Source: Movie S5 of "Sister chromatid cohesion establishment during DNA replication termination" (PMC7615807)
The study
The authors use cell-free Xenopus laevis egg extracts to replicate single DNA molecules tethered to a glass surface, and image them by fluorescence to study how cohesin, the ring complex that links sister DNAs, behaves during replication.

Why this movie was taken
It belongs to an assay for whether two newly copied sister DNAs are held together. A linear DNA is stretched and attached to the surface at both ends through 3' biotins only. Each end carries 48 lacO sites bound by LacI, which stops replication forks before the ends. Replication starts from many origins, and Alexa Fluor 647-dUTP is built into new DNA (presumably the red signal). Free dye and LacI are then washed out, and extract with IPTG is added to release LacI so that replication can finish. The assay was run in mock-depleted, cohesin-depleted and cohesin-rescued extracts; which one is shown here is not stated. LacI and cohesin are not evidently shown. There is one panel, apparently one DNA lying horizontally. Frame interval and scale are not given.

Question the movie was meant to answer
What happens to the labelled, newly replicated DNA over time once the blocks at the ends are removed?

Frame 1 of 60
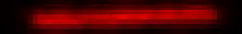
The system is a single linear DNA, copied by the replication machinery of frog egg extract and now held as two sister duplexes stretched between two surface anchors. Many origins fire, the CMG helicase unwinds the parental strands, polymerases copy both, and converging forks merge. Forks heading outward stall at the LacI-bound lacO arrays, so a short unreplicated stretch should still join the sisters at each end.

The anchoring is what makes the test work. Only 3' ends carry biotin, so each parental strand is fixed at one end, and the two at opposite ends. Once IPTG releases LacI and the forks run off, each sister keeps a single anchor. Unlinked sisters should recoil like relaxed springs toward opposite anchors; sisters linked by cohesin, or by residual intertwining, could stay extended as a bridge.

At this moment the DNA is still taut: Alexa 647-dUTP signal runs as one nearly unbroken line along the molecule, so most of it between the arrays has been copied. Mild unevenness probably reflects variable dye incorporation or thermal motion. The sisters lie too close to resolve, so a single line does not itself show cohesion; the remaining end blocks, if still in place, would hold them together anyway.

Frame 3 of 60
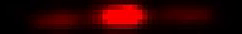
The end blocks have probably been cleared and the forks have run off, because the sister DNAs abruptly give up their shared taut line. The molecule was still fully extended one frame earlier, then most of the Alexa 647-labelled DNA gathered into one intense central cluster, with a faint arm reaching toward each anchor. Such a sudden change fits elastic release of stretched DNA better than gradual compaction.

Unlinked sisters should recoil to opposite anchors. Here they meet in the middle, so something still holds them together. The likely geometry is that each sister's free end has retracted to an internal linkage, while its anchored part stays stretched as a single, dimmer duplex. This refines my earlier "bridge": linked sisters form a central cluster with two arms.

Cohesin is the leading candidate for the link, but residual intertwining is possible, and chromatin compaction may add to the cluster. The cluster looks saturated, so its DNA content cannot be judged.

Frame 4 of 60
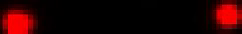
The sisters have now come apart: within one frame the central cluster and its two arms are gone, and the Alexa 647-labelled DNA sits in two compact foci with no detectable DNA between them. Each focus lies beyond the end of the former labelled line, by roughly a tenth of its length. That is where the biotins should be, since the lacO arrays flanking the labelled stretch were copied after free dye was removed. Each sister has therefore recoiled to its single 3' biotin, the outcome expected when both forks have run off and nothing links the duplexes.

Whatever joined them in the middle was short-lived, which weakens my earlier case for cohesin. An intertwining removed by topoisomerase II, or a few weak links pulled apart by tension, would fit better. In another movie of the study, a DNA carrying labelled cohesin keeps a similar internal cluster for many frames without splitting. Two retracting free ends passing each other remain possible, but that needs both ends freed together and a frame caught as they cross. Breakage is possible too, but one cut in an arm should have sent nearly everything to one side. The result suggests absent or failed cohesion, though one molecule cannot identify the extract.

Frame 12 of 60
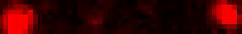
The sisters stay apart. Each Alexa 647-labelled duplex remains a compact focus at its own anchor, with only frame-to-frame jitter in outline, as expected for a coil tethered by one 3' biotin. The separation was therefore an abrupt, one-way step. Once the tension was lost, nothing pulled the free ends back across the gap, and no DNA bridge re-forms between the foci.

The foci also fail to spread outward, probably because free DNA coils entropically and, in egg extract, is readily packed into nucleosomes. Any cohesin present would have little chance to link them now: in other systems cohesion is normally built at the fork, while the sisters are still side by side.

A faint patchy haze rises between the anchors, but it follows no line joining them, and the brighter speck is seen only in the current frame. It is more likely background, perhaps exposed by display rescaling as the dye bleaches, than a residual link.

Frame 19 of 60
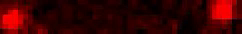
The sisters remain separated, each held at its own anchor. No Alexa 647-labelled strand reconnects them, and the patches between the anchors change place from frame to frame, which supports reading them as background rather than a residual link.

The one trend is that the focus at one anchor (the larger one before) shrinks steadily, losing more than 40% of its bright area between frames 13 and 19, while its partner only fluctuates around a similar size. That sister may be packing more tightly as extract histones assemble nucleosomes on its slack DNA, but chromatin compaction is a guess, since histones are not labelled. Bleaching could also shrink a saturated spot by dropping its rim below saturation, although similar bleaching should affect both sisters unless their dye content or illumination differs. Loss of some labelled DNA is possible too, but no fragment is seen leaving. In any case, the partner does not visibly gain what this focus loses, so DNA transfer between sisters is unlikely.

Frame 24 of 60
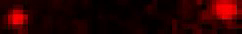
The sisters remain separate, each coiled at its own 3' biotin. No Alexa 647-labelled strand spans the gap, and the specks between them last only a frame, so neither relinking nor a stretched residual bridge is detected.

Neither focus shows steady compaction. One sister's focus swells over a few frames and then shrinks abruptly in the current one, while its partner contracts briefly early on and recovers. My earlier suggestion of progressive nucleosome packing is therefore weakened, because packing should not reverse so readily. A slack duplex held at one end is free to fluctuate in shape and in height above the glass, which probably explains much of the flicker.

The latest drop coincides with a dimmer background across much of the gap, so uneven illumination or focus may contribute. Strand breakage or dye loss cannot be excluded from one frame, but no fragment is seen leaving and the partner does not gain signal.

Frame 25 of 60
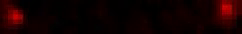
The sisters have not changed their arrangement: each duplex is still coiled at its own 3' biotin, and no Alexa 647-labelled strand joins them across the gap.

The dimming that struck one sister a frame ago now reaches the other. The sister that had stayed bright loses more than half its signal and all of its saturated core, while the one already dimmed fades further and shrinks by about a third. Both end at nearly the same peak brightness, and the haze around and between them is lower too. Two duplexes that appear unlinked and sit at opposite anchors have no obvious reason to compact or lose DNA almost together, so a shared drop in excitation, focus or detection, slightly uneven across the field, is the likeliest cause. Simple defocus should have broadened the foci.

This strengthens the illumination explanation for the previous drop, and I would now put less weight on coil motion as the main source of flicker. The sisters' losses since frame 23 are unequal, about 60% and 40%, so some real change in coil shape or dye content may be included, but no fragment is seen leaving. If the signal recovers, lasting loss of DNA or dye would be unlikely.

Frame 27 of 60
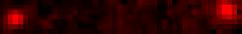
One sister regains most of its Alexa 647 signal within two frames, while the other has only begun to recover. Both are still coiled at their own 3' biotins. The sister that dimmed last again has a saturated core and nearly nine tenths of the signal it had before the dip. The one that dimmed first is brighter at its peak, but its bright area stays well under half of its former size. The haze between them also rises.

Free dye was washed out before this stage, so new incorporation should not restore signal, and broken-off DNA or bleached dye would not be expected to return. This makes lasting loss an unlikely cause of the dip for the first sister and supports a shared change in illumination, focus, detection or display scaling. For the second, some loss or a lasting change in coil shape cannot yet be excluded.

The unequal recovery suggests that independent movement of each slack coil, including in height above the glass, adds to the shared change, so I may have discounted coil motion too far. The brighter patches across the gap form no continuous strand between anchors, so there is still no sign that the sisters have relinked.

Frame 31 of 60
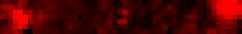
The sisters stay separate, each a slack duplex coiled at its own 3' biotin, and no Alexa 647-labelled strand joins them. The sister that had lagged after the dip now regains its signal, returning to its pre-dip level, which argues against a lasting loss of its DNA or dye. Its coil edges slightly inward over the last two frames, but the partner's focus shifts a little the same way, outward, and their separation stays within its usual range. Stage or registration movement can therefore explain much of this small step.

Both foci are brighter than before. The larger one swells, shrinks and swells again to a broad saturated patch, a reversal that argues further against steady packing of the DNA. It does not do so in step with its partner, so coil motion probably contributes. Because the background brightens too, changing illumination or display scaling may add to it.

A small speck brightens midway between the anchors in the current frame, near where the sisters briefly gathered earlier. A linkage there should have labelled arms reaching both foci, and none are visible, so it is more likely background, or possibly a stray labelled fragment, than renewed cohesion.

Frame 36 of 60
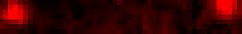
The sisters remain unlinked, each coiled at its own 3' biotin, and the gap between them holds no continuous Alexa 647-labelled strand. The speck midway between the anchors is gone one frame after it appeared. A fainter patch shows near the same place two frames later and then fades, still without arms reaching either focus, so it was probably background or a stray labelled fragment rather than a re-formed link.

Late in the interval both foci step sideways in the same frame, by a similar amount and in the same direction, so one moves outward while its partner moves inward. Re-established cohesion should have drawn the two sisters toward each other, so a shift of the stage or image registration is the likelier cause.

The larger sister's focus loses its broad swelling at once and then fluctuates, while its partner keeps a similar size. That again looks like coil or signal fluctuation, with no sign of progressive packing or DNA transfer.

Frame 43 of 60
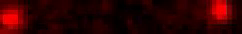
The sisters remain apart, each a slack duplex coiled at its own 3' biotin, with no Alexa 647-labelled strand between them. The foci repeatedly step together along the DNA axis, including a joint step in the current frame, while their separation stays nearly constant. They also move together across the axis, by similar amounts. Sisters being drawn together by a new link should instead close the gap, so this supports stage or registration jitter and firm anchoring at both ends.

One sister's saturated core shrinks for a few frames and then partly recovers, while its partner's declines more gradually. The two signals do not rise and fall in step, which shared illumination cannot easily explain, so each coil is probably changing shape or height on its own tether. Independent sideways wandering of either coil is not evident beyond the shared movement.

Specks in the gap last only a frame. Within detection limits, the loss of linkage appears stable, with no lasting compaction or DNA loss.

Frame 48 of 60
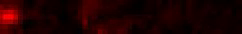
One sister has probably just come off the surface. Its Alexa 647-labelled coil is now gone from its anchor, with no remnant. The loss has a prelude: two frames earlier the focus dropped abruptly to little more than half its signal and briefly moved away from its partner across the DNA axis, while the partner stayed bright. Part of its DNA may have broken off then, or the coil may have lifted away from the glass as its attachment loosened.

Bleaching should fade a heavily labelled duplex gradually, and a general drop in illumination cannot explain the loss, because the other sister remains visible, though smaller and dimmer. Likely causes are failure of the single 3' biotin attachment or a cut close to it, after which the DNA diffuses or is carried away. A brief excursion out of the imaged layer is possible until later frames show whether it returns.

A hazy patch appears in the gap at the same moment, stronger than the patches in the preceding frames. It could be some of the released DNA, blurred by motion, but may be background. The remaining sister gains no signal, as expected if nothing links the two; a linked partner should have been retained beside it. My earlier inference of firm anchoring at both ends therefore held only until now.

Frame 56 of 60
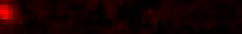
The detached sister does not come back, so its loss now looks lasting. No Alexa 647-labelled focus reappears at its anchor in any later frame, which makes a brief excursion out of the imaged layer unlikely. Failure of its 3' biotin attachment or a cut near the anchor remains the best guess. The hazy patch in the gap vanishes one frame after the loss; that fits either released DNA leaving or background.

The other sister stays coiled at its own anchor. Its focus brightens again within one frame, so the earlier dimming was not loss of its DNA. It then moves steadily outward until the edge of the view cuts into it, and its recorded signal falls by about half, so its dwindling size cannot be read as compaction or DNA loss. The movement continues, at about the same pace, a shift that both foci shared in the frames just before the loss, so stage drift is more likely than tether motion. Drift this way would carry the missing sister further into view, so it does not explain its absence.

The cohesion readout is unchanged: the sisters had separated long before one was lost.

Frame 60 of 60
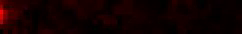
The remaining sister ends the movie still coiled at its own 3' biotin, but its Alexa 647-labelled focus now lies largely beyond the edge of the view. The focus dims abruptly two frames before the end, then brightens again only in a narrow strip at the edge. That recovery argues against detachment, and much of the apparent shrinkage is probably clipping as the focus continues outward. The shift carries on the steady movement seen before, so stage drift is more likely than tether motion. Because of the clipping, neither compaction nor DNA loss can be judged here.

The detached sister's anchor stays empty, and the patches in the gap still last only a frame.

Overall, the two copies gathered briefly at the centre, recoiled to opposite anchors and never visibly rejoined, so no lasting cohesion held them once replication could finish. That would fit cohesin-depleted extract, but occasional cohesion failure in mock-depleted or rescued extract could look the same in a single molecule.

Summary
Frog egg extract copied one DNA molecule from what are expected to be many origins, marking new strands with Alexa 647-dUTP. LacI should have stalled the outermost forks, leaving the sisters joined at both ends. Because only 3' ends carry biotin, finishing replication leaves each sister a single anchor, at opposite ends. Unlinked sisters should then recoil apart, while linked sisters should stay bridged.

In frames 1–2 the sisters share one stretched line. By frame 3 most labelled DNA has gathered in a central cluster with two arms, each at about 40–50% of the line's former brightness, as expected for one duplex per arm. Both ends had therefore probably been released while an internal link kept the DNA central. By frame 4 each sister is a compact focus just beyond the end of the former labelled line, where its anchor should be. They stay apart through frame 47, with joint steps that fit stage jitter and flicker that probably reflects coil motion and illumination. One sister loses nearly half its signal at frame 46, disappears at frame 48 and does not return. The other remains, but drifts largely out of view by frame 60.

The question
After block removal, the labelled DNA gathers briefly at the centre and then splits into two foci at opposite ends, with no visible bridge afterwards. Frames 1, 3 and 4 show the change, and frames 4–47 show that it lasts. For this molecule, the fate of the DNA is clear: the sisters separate, so they lacked lasting cohesion.

The movie answers only partly what this says about cohesin. Cohesin is not evidently visible, the extract is not stated and the movie has no comparison molecule. In another movie of the study, a collapsed DNA carrying labelled cohesin keeps an internal cluster to the end without splitting, which shows what lasting linkage can look like. Separation fits cohesin depletion but does not prove it. The loss at frame 48 follows separation and does not alter the readout.

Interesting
1. The central cluster in frame 3 may be a short-lived link: an intertwining, an unfinished internal fork pair, or weak cohesion. Free ends passing each other could look similar, but that needs a rarer coincidence of timing. Confidence is low to moderate for a link and low for its nature. Faster imaging, topoisomerase II inhibition and labelled cohesin or CMG would help separate these.

2. Both ends seem to release almost together. If one finished first, one sister should recoil while the other stayed stretched, and no such stage is seen between frames 2 and 3. The similar dimness of the two arms agrees that both ends were already free. This could mean rapid, similar clearance of both LacI arrays, or simply slow sampling. Confidence is low to moderate. Labelled LacI, faster imaging and arrays of unequal length would test it.

3. One sister is lost in two steps, a sharp drop at frame 46 and disappearance at frame 48, while the other persists. Anchor failure or a cut near it is likely, and the first step may be partial breakage or lifting from the glass. The independent loss agrees with the sisters being unlinked. Confidence is high for loss from view and low for cause. Repeats with stronger anchors, end labels or nuclease controls, across extracts, would test it.

